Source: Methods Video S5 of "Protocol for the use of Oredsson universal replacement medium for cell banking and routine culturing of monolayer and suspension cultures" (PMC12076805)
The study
The authors give protocols for thawing, culturing and freezing cells in an open-formulation, xeno-free medium (OUR medium), and try it on adherent cell lines (VERO, A549), suspension cell lines (THP-1, Jurkat) and human CD4+ T cells.

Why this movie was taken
Cells are usually checked only at single time points, so the authors filmed them for days. This is a suspension line in the suspension version of OUR medium (RPMI 1640 base, no attachment proteins, human serum albumin from human serum). Which line is unsure: the text says THP-1 (human monocytic), but the video's own title says Jurkat (human T lymphocyte). Single panel, unlabelled cells, greyscale phase contrast, M3 holographic microscope with 10X phase contrast objective. No drug or stimulus is described. One image every 10 min for a stated 77 h (the file has 471 frames, about 78 h at that interval). No clock or scale bar is printed.

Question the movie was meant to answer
How do the cells behave over several days in this medium, in number, division, movement, contact with each other and survival?

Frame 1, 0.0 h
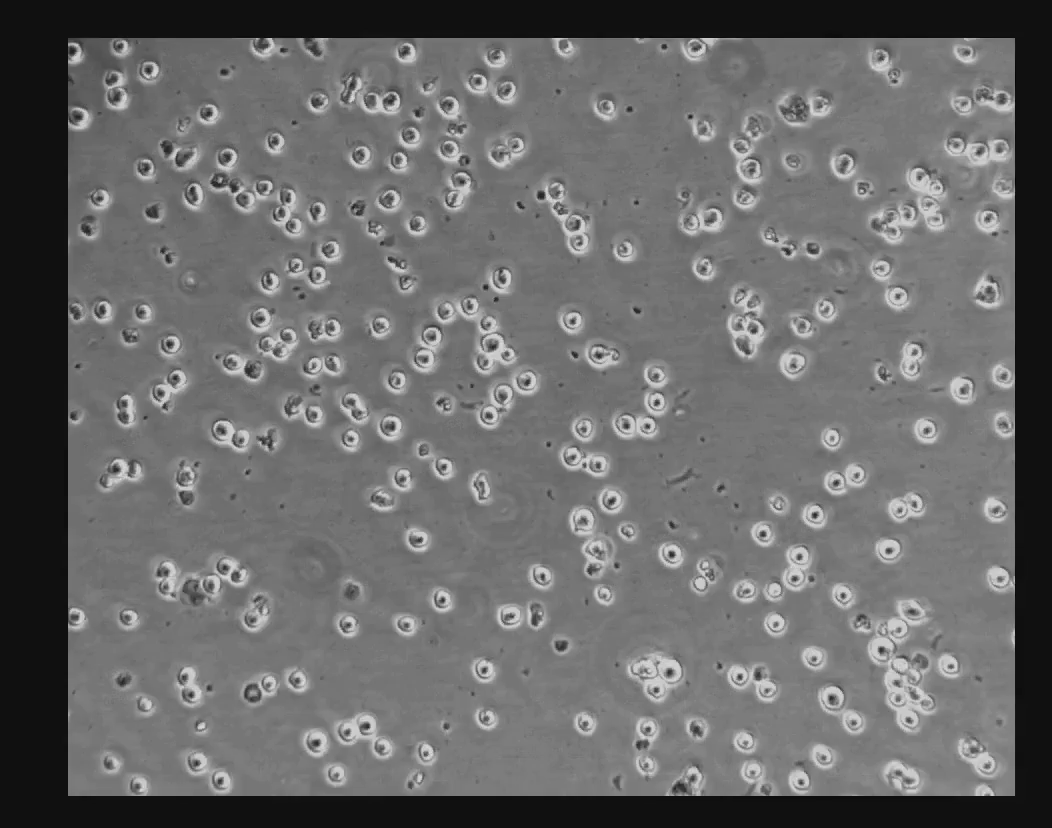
These are human leukaemia cells, either THP-1 monocytic or Jurkat T cells, that live without a substrate. They have settled under gravity on the vessel floor, in medium that supplies albumin but no attachment proteins. Each cell stays rounded because its cortical actin and membrane tension are not opposed by spreading adhesions. Such lines normally grow by repeated division, roughly once every one to two days in other cultures, so about 78 h could span two or more doublings if the medium supplies enough nutrients, lipids, iron and growth signals. The film tests whether these cells divide, move, stick together and survive.

At the start the population is sparse and mostly viable-looking: a few hundred cells are round, smooth-edged and bright-haloed, as expected of intact cells that retain their volume and refractive index. The dark central spot probably owes much to the optics of a sphere, so I would not read it as a nucleus. Cell diameters vary, consistent with mixed cell-cycle stages, and many cells sit in pairs or small clumps, which could be recent sisters, adhesion or chance settling. A minority are dark, shrunken and granular among small fragments, probably dead cells carried over from handling or earlier culture. A few are elongated or irregular, perhaps motile or damaged; one frame cannot tell.

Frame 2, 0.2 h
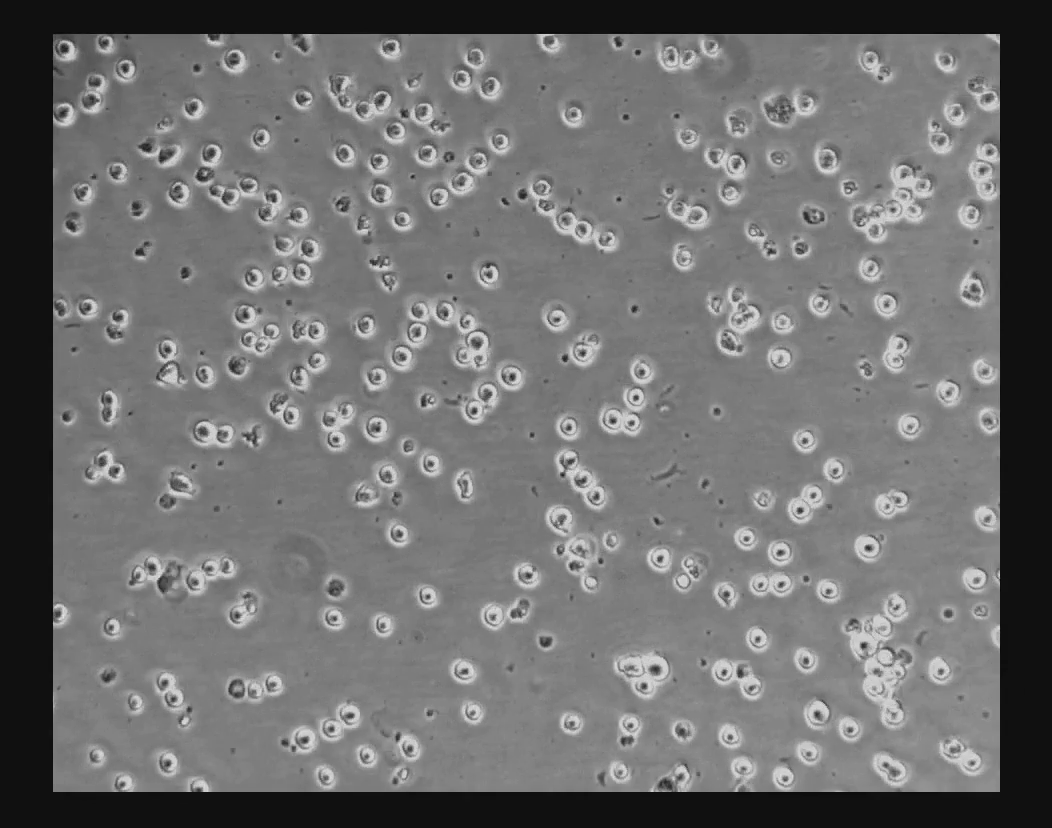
The cells are already rearranging individually on the floor, without a secure hold on it. Once the shared shift of the whole field is discounted, much of the floor debris keeps its arrangement, while some intact cells move up to about one cell diameter and exchange neighbours. In the lower right, one member of a touching pair leaves its partner and meets a smaller cell. This shows that at least some contacts are loose and reversible, and that pairing does not by itself mark sisters. The differing movements argue against uniform flow alone, but local convection, rolling and weak active motility remain possible.

An elongated cell above the large lower-right clump becomes rounder, while a nearby round cell becomes teardrop-shaped. Actomyosin remodelling could change shape this quickly, although turning of a loose cell could contribute. The large clump largely stays together, perhaps through stronger adhesion or crowding. I see no clear completed division, and ten minutes is too short to judge growth.

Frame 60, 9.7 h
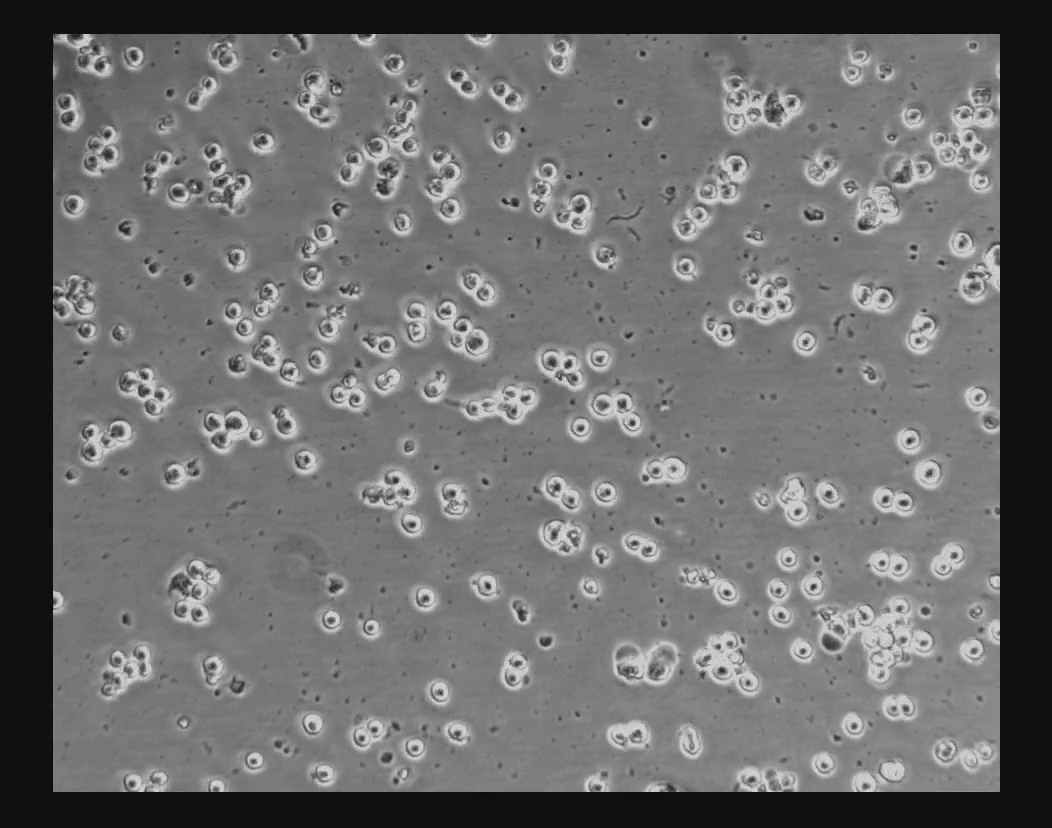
The cells are now both dividing and gathering into clusters, so this medium supports at least some complete cell cycles. Above the big lower-right clump a large round cell turns irregular at 1.8 h and is two adjoining cells by 2.0 h, with no partner approaching, so mitosis is the clear reading. The new pair then rolls and at times stands on end, looking like one small bright cell (around 2.6 and 3.8 h), so a single that becomes a pair is not by itself proof of division. Another probable division, near the same clump, adds a cell to a small group between 6.6 and 7.7 h.

Clustering is driven mainly by encounters: separate cells meet within the first 2 h, two singles right of centre meet by about 7.2 h, and a loose row at lower left compacts into a rosette by 8-9.7 h. Reversible integrin or other surface adhesion probably holds them, with rolling or active crawling bringing them together.

Some cells are failing. Two neighbours at lower centre begin to balloon, the first by 1.8 h and the second by about 5-6 h, with granular contents pushed aside, and stay swollen. This suggests membrane blistering and lost volume control. A cell at the edge of the big clump likewise enlarges at about 4.4 h and has become a dark, pale-rimmed body by 6.1 h, probably another death.

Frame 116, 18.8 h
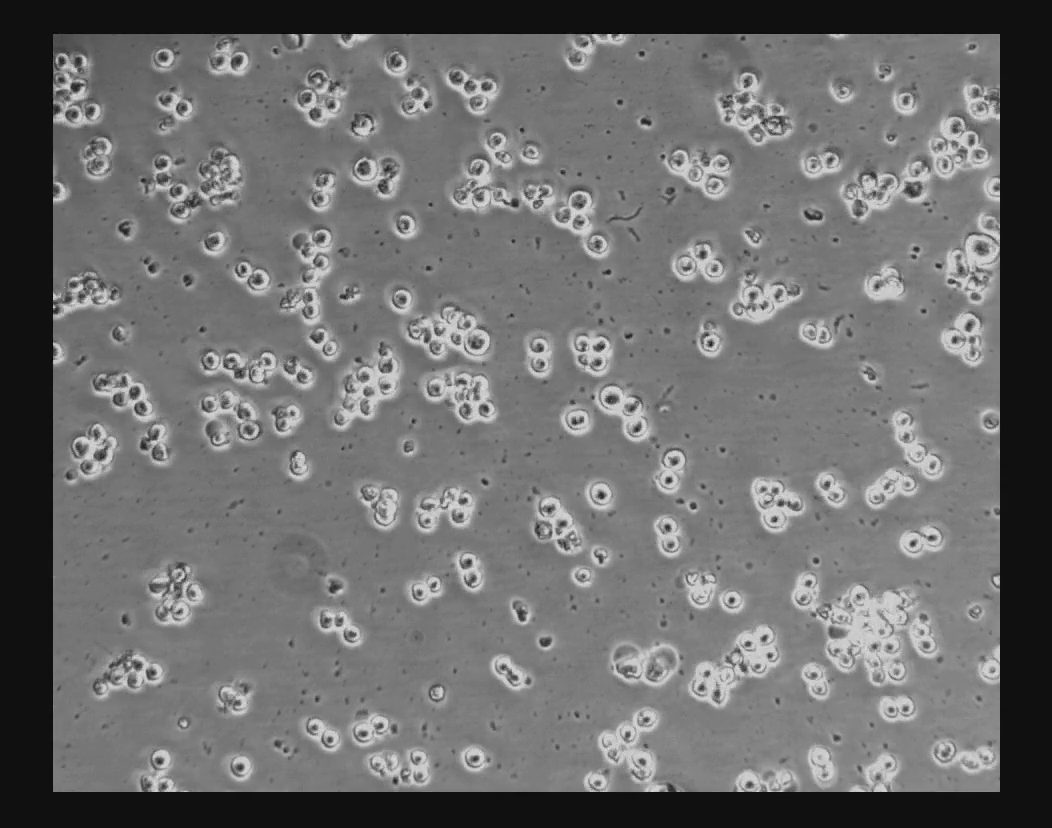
The cells keep cycling, and their daughters now feed the clusters. On the right side of the field, three isolated round cells each give way to a close pair of smaller cells, at 12.1-12.3, 16.2-16.7 and 17.4-17.9 h, with no partner seen approaching. Each change takes no more than about half an hour, as expected of mitosis, and the spread in time fits an unsynchronised population. The first pair stays together for hours, then touches the pair just born from its larger neighbour, so the short chain present at 18.8 h is two sets of sisters end to end. This qualifies my earlier emphasis on encounters: sisters that fail to separate also build clusters.

Encounters still matter. Loose rows left of centre condense into compact groups by about 14-16 h, and the large lower-right clump takes in nearby cells, leaving fewer singles. Cells probably roll or crawl until surface adhesion holds them; motility and drift cannot be separated here.

The two ballooned cells barely move or change, which makes transient blebbing unlikely and favours lasting damage or death. Division is clear, but overlap in clumps prevents a reliable doubling time.

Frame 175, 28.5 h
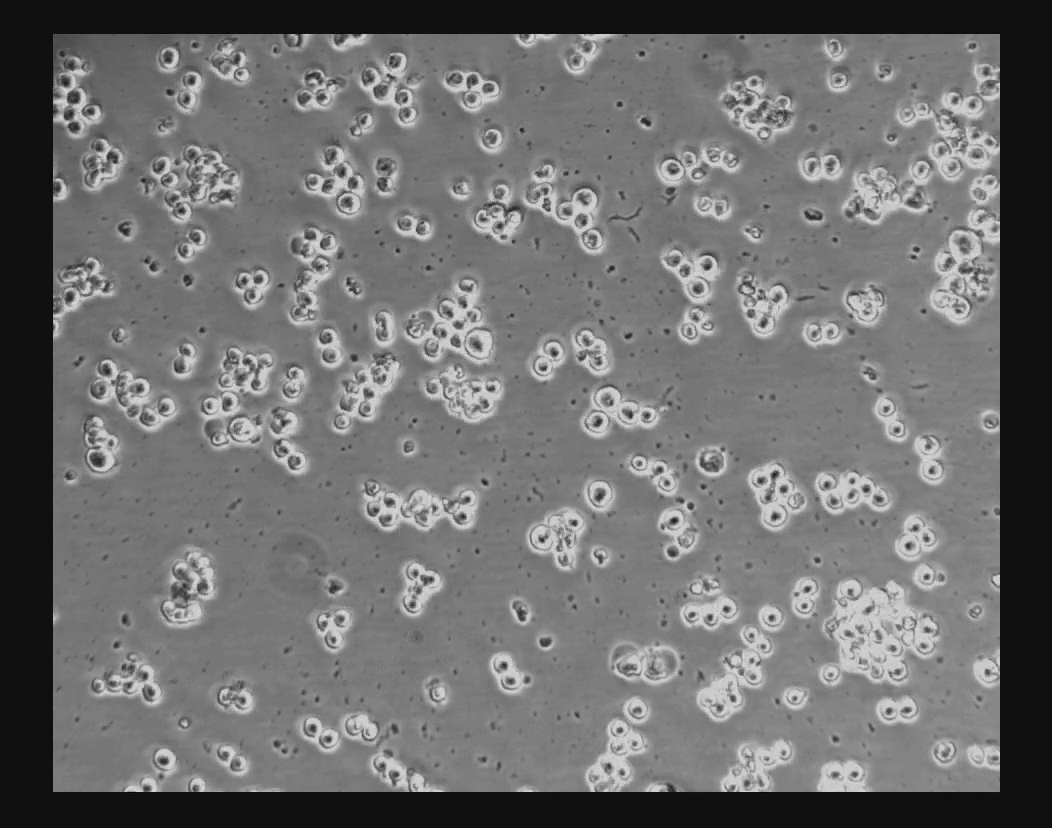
The cells keep dividing and building compact clusters, while some thin contacts break. On the right, a chain made of sister pairs comes apart into pairs by 21.5 h. Nearby, a pair and a four-cell row meet by about 23.6-24.2 h and are still joined at 28.5 h, so a small group can also hold for hours. Cells with several contacts probably hold better than those at the end of a chain. The big lower-right clump is rounder and denser by 28.5 h, perhaps through cortical tension, neighbour exchange and some piling up.

Division is well supported: in the upper left part of the field, isolated round cells give way to close pairs at 25.2-26.0 h and, twice, at 26.5-27.0 h, with no partner arriving.

Two deaths take different forms. At centre right a cell parts abruptly from its partner between 21.6 and 21.8 h, ending more than a cell diameter away with particles scattered between them. It then stays fixed, swells by 23.3-23.6 h and turns granular by about 24.4 h, which suggests failing volume control. At the edge of a neighbouring cluster another cell breaks into small beads at 24.7-26.0 h, as in apoptotic blebbing, and its granular remains stay attached. The two ballooned cells persist without recovery.

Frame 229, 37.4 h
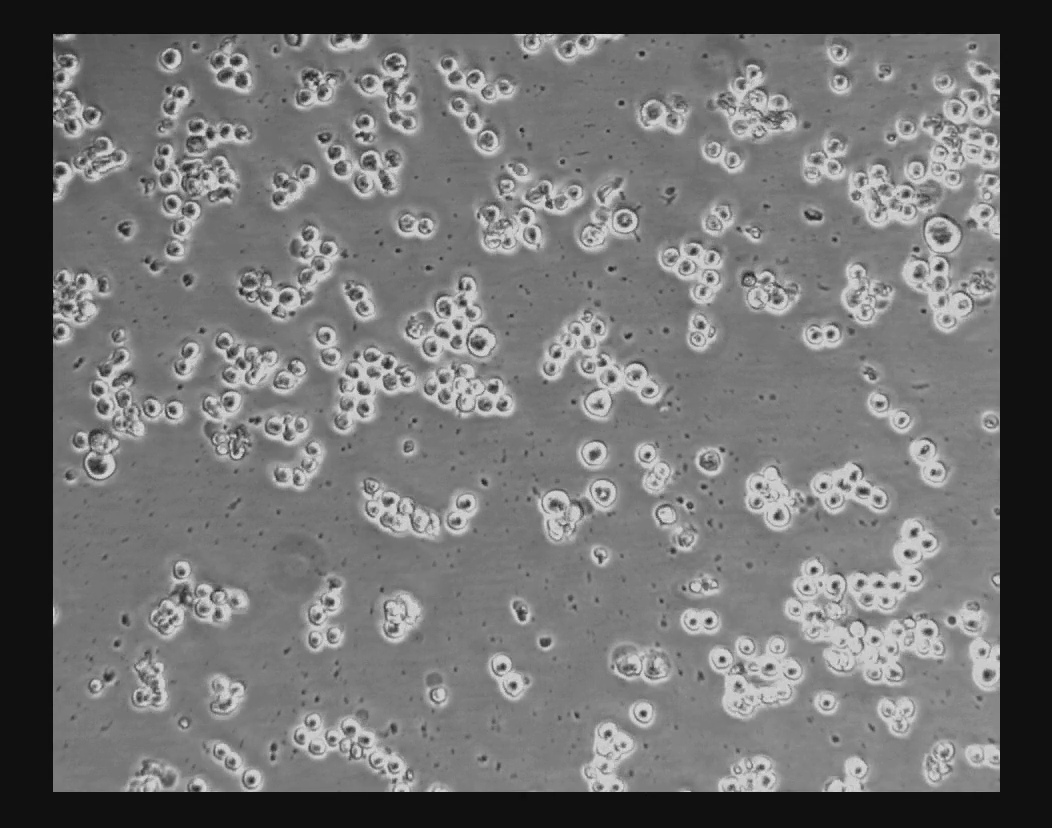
The clusters behave as rearranging aggregates: they merge, but also loosen and break up. The big lower-right clump opens by about 30 h, is more compact again around 31.5 h, and by 37.4 h has spread into linked subgroups. This weakens my view that several shared contacts hold cells better. Adhesions are probably weak enough for motility, neighbour exchange and drift to reopen a clump. Right of centre, a small group joins a nearby chain by 32.9-34.4 h and stays joined, while one of the chain's cells leaves by 30 h and remains single.

Proliferation continues: in a pair below the big clump, one member shrinks in outline and turns bright at 32.1 h and is two cells by 32.9 h, with no cell arriving, so the pair is a trio from then on. Some cells are large without visibly dividing: one near the right edge, already large by 18.8 h, is about 1.4 times as wide as a typical single cell, and another beside the central cluster stays large throughout. Hours at that size argue against ordinary mitotic rounding; delayed division, failed cytokinesis or swelling could explain it. The damaged ballooned cells still do not recover, and their domes are becoming faint.

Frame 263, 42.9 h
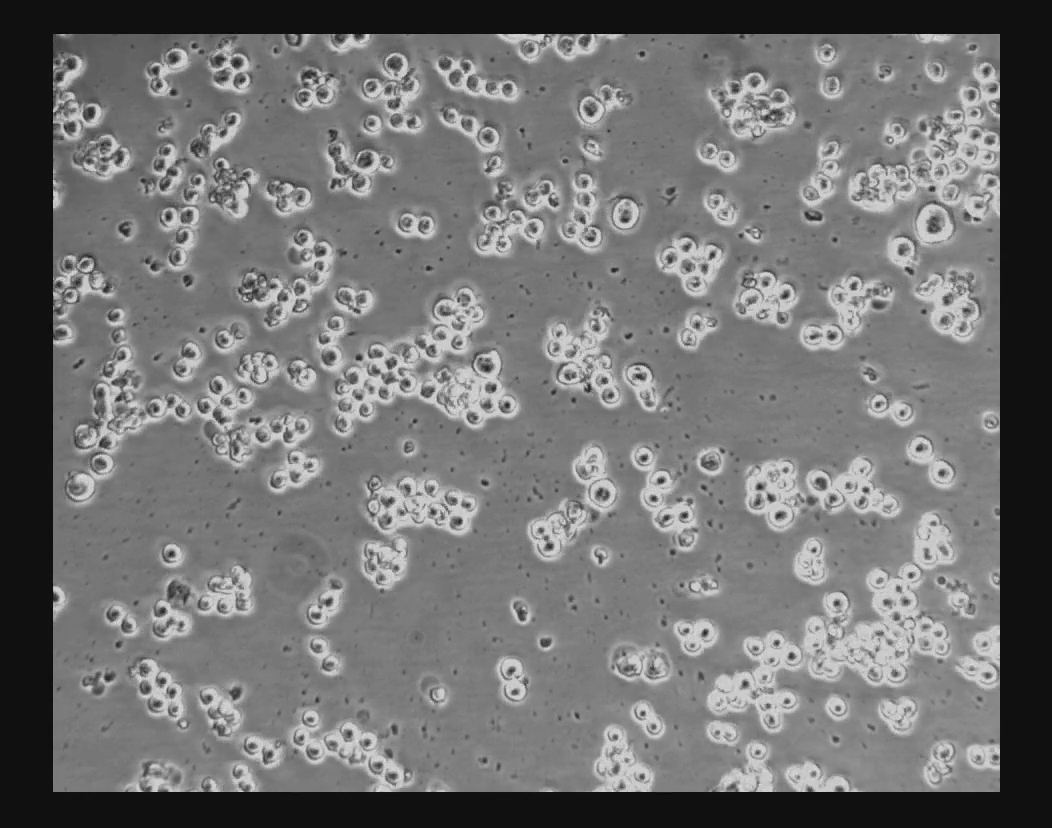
Division and reversible clustering run side by side, so the culture is still cycling after almost 43 h. In the long-lived pair just left of the big lower-right clump, one member turns irregular at 42.1 h and the pair is a trio by 42.4 h, with no cell arriving. Right of centre, a large cell that is round and single at 42.8 h becomes a lobed body at 42.9 h, probably the start of cleavage. By contrast, a small bright body right of centre that lies down as two cells by 38.2 h is a pair that had already been visible for hours and had tipped on end, so it is not a new division; it shows how freely joined cells roll on this floor.

Contacts break and re-form within hours: a right-hand chain splits by 39.2 h and rejoins by 41.1 h. The big clump tightens, sheds a pair that becomes a detached compact trio, and touches the group beside it by about 41 h. The central clusters link up. Weak, renewable adhesion plus motility or drift would explain this better than stable junctions.

The giant cell near the right edge still has not divided, making ordinary mitotic rounding less likely. The ballooned cells stay inert.

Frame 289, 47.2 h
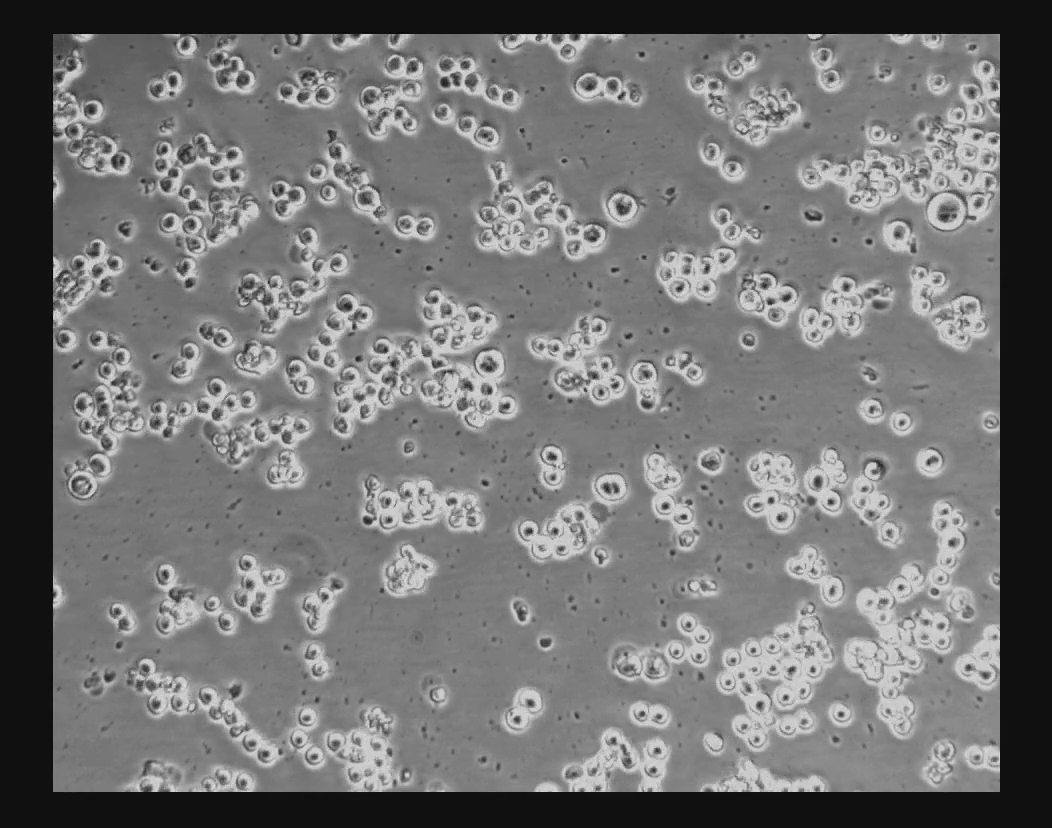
Cell aggregates are exchanging members and changing partners faster than they are maturing into stable colonies. The lower-right clump joins the group on its left by about 44.4 h and forms a broad mass by 46.5 h. Only 40 min or so later it parts into a looser sheet of countable cells and a denser, overlapping clump. A link between large groups can therefore fail within an hour, probably because few weak contacts span it while cells crawl or drift.

The trio left of the clump becomes four at 43.1-43.6 h: the remaining undivided cell of the original pair splits about an hour after its partner, as expected if the two are sisters in step. The lobed cell right of centre resolves by about 43.7 h into two daughters and a small third body, perhaps a fragment shed in an uneven division. A large cell beside it shows two or three dark internal bodies already at 43.6-44.2 h and two at 47.2 h; lasting this long, they suggest more than one nucleus rather than late mitosis.

Two loosely paired cells near the right edge separate steadily, and one reaches a neighbouring short chain by 46.5 h. By 47.2 h it is darker with a bright crescent, perhaps because it has climbed out of focus. The giant right-hand cell remains undivided, and the ballooned pair persists.

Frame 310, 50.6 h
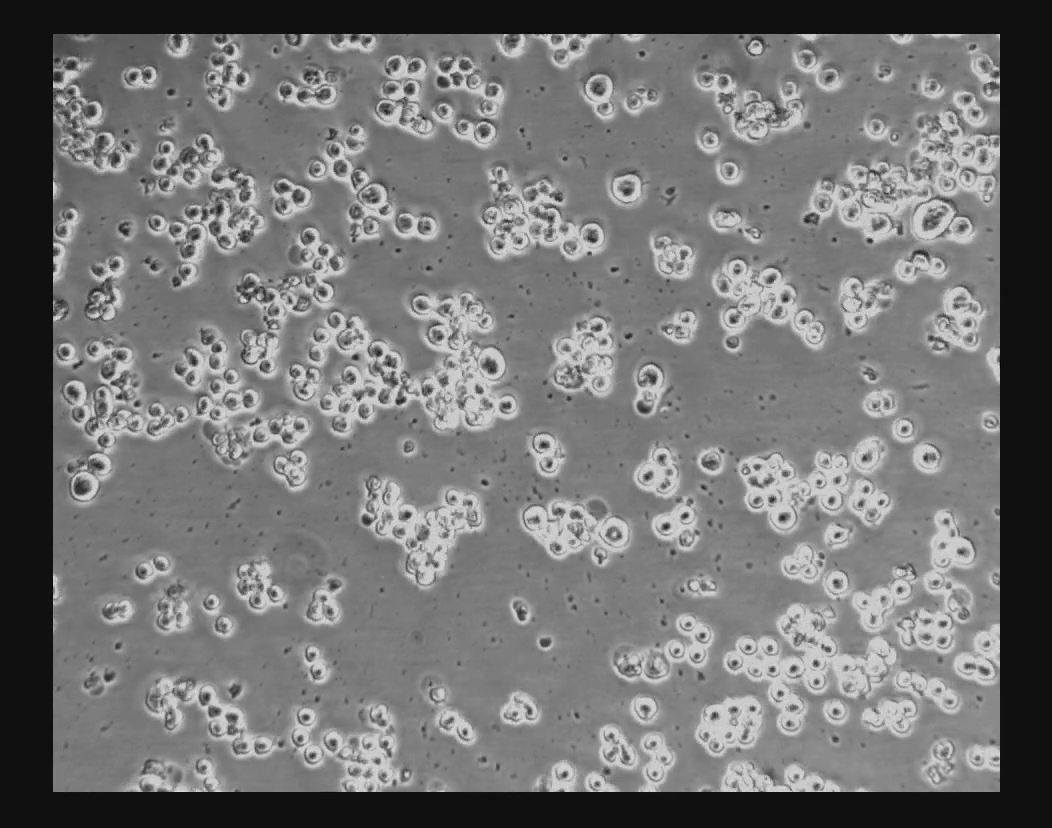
The giant right-hand cell tries to divide and fails. It becomes irregular and pinched by 48.5-48.8 h, and at 49.0-49.3 h it is two bodies, each with its own dark centre, joined at a narrow neck. By 49.5 h the neck has widened into a single rod with two dark masses, and by 50.0 h the cell is one round body again. No other large cell is there before or after, so this is probably a cleavage furrow that regressed, which would leave a binucleate or polyploid cell.

Normal division continues. Right of centre, one of the two sisters born at about 12.3 h turns irregular at 50.1 h and is two smaller adjoining cells by 50.6 h, a cycle of about 38 h. Its sister, which has stayed beside it throughout, is still single, so even sisters are not tightly in step.

The large central cell with two internal bodies does not divide; it later shows a single dark centre, which fits two nuclei seen from another angle. Meanwhile clusters trade cells: a loose sheet breaks up by 47.8 h, one part compacting while others probably join the neighbouring group. Lower right, aggregates crowd together by 49.5 h, then a compact clump separates by about 50.1 h. This fits weak adhesion with motility or drift.

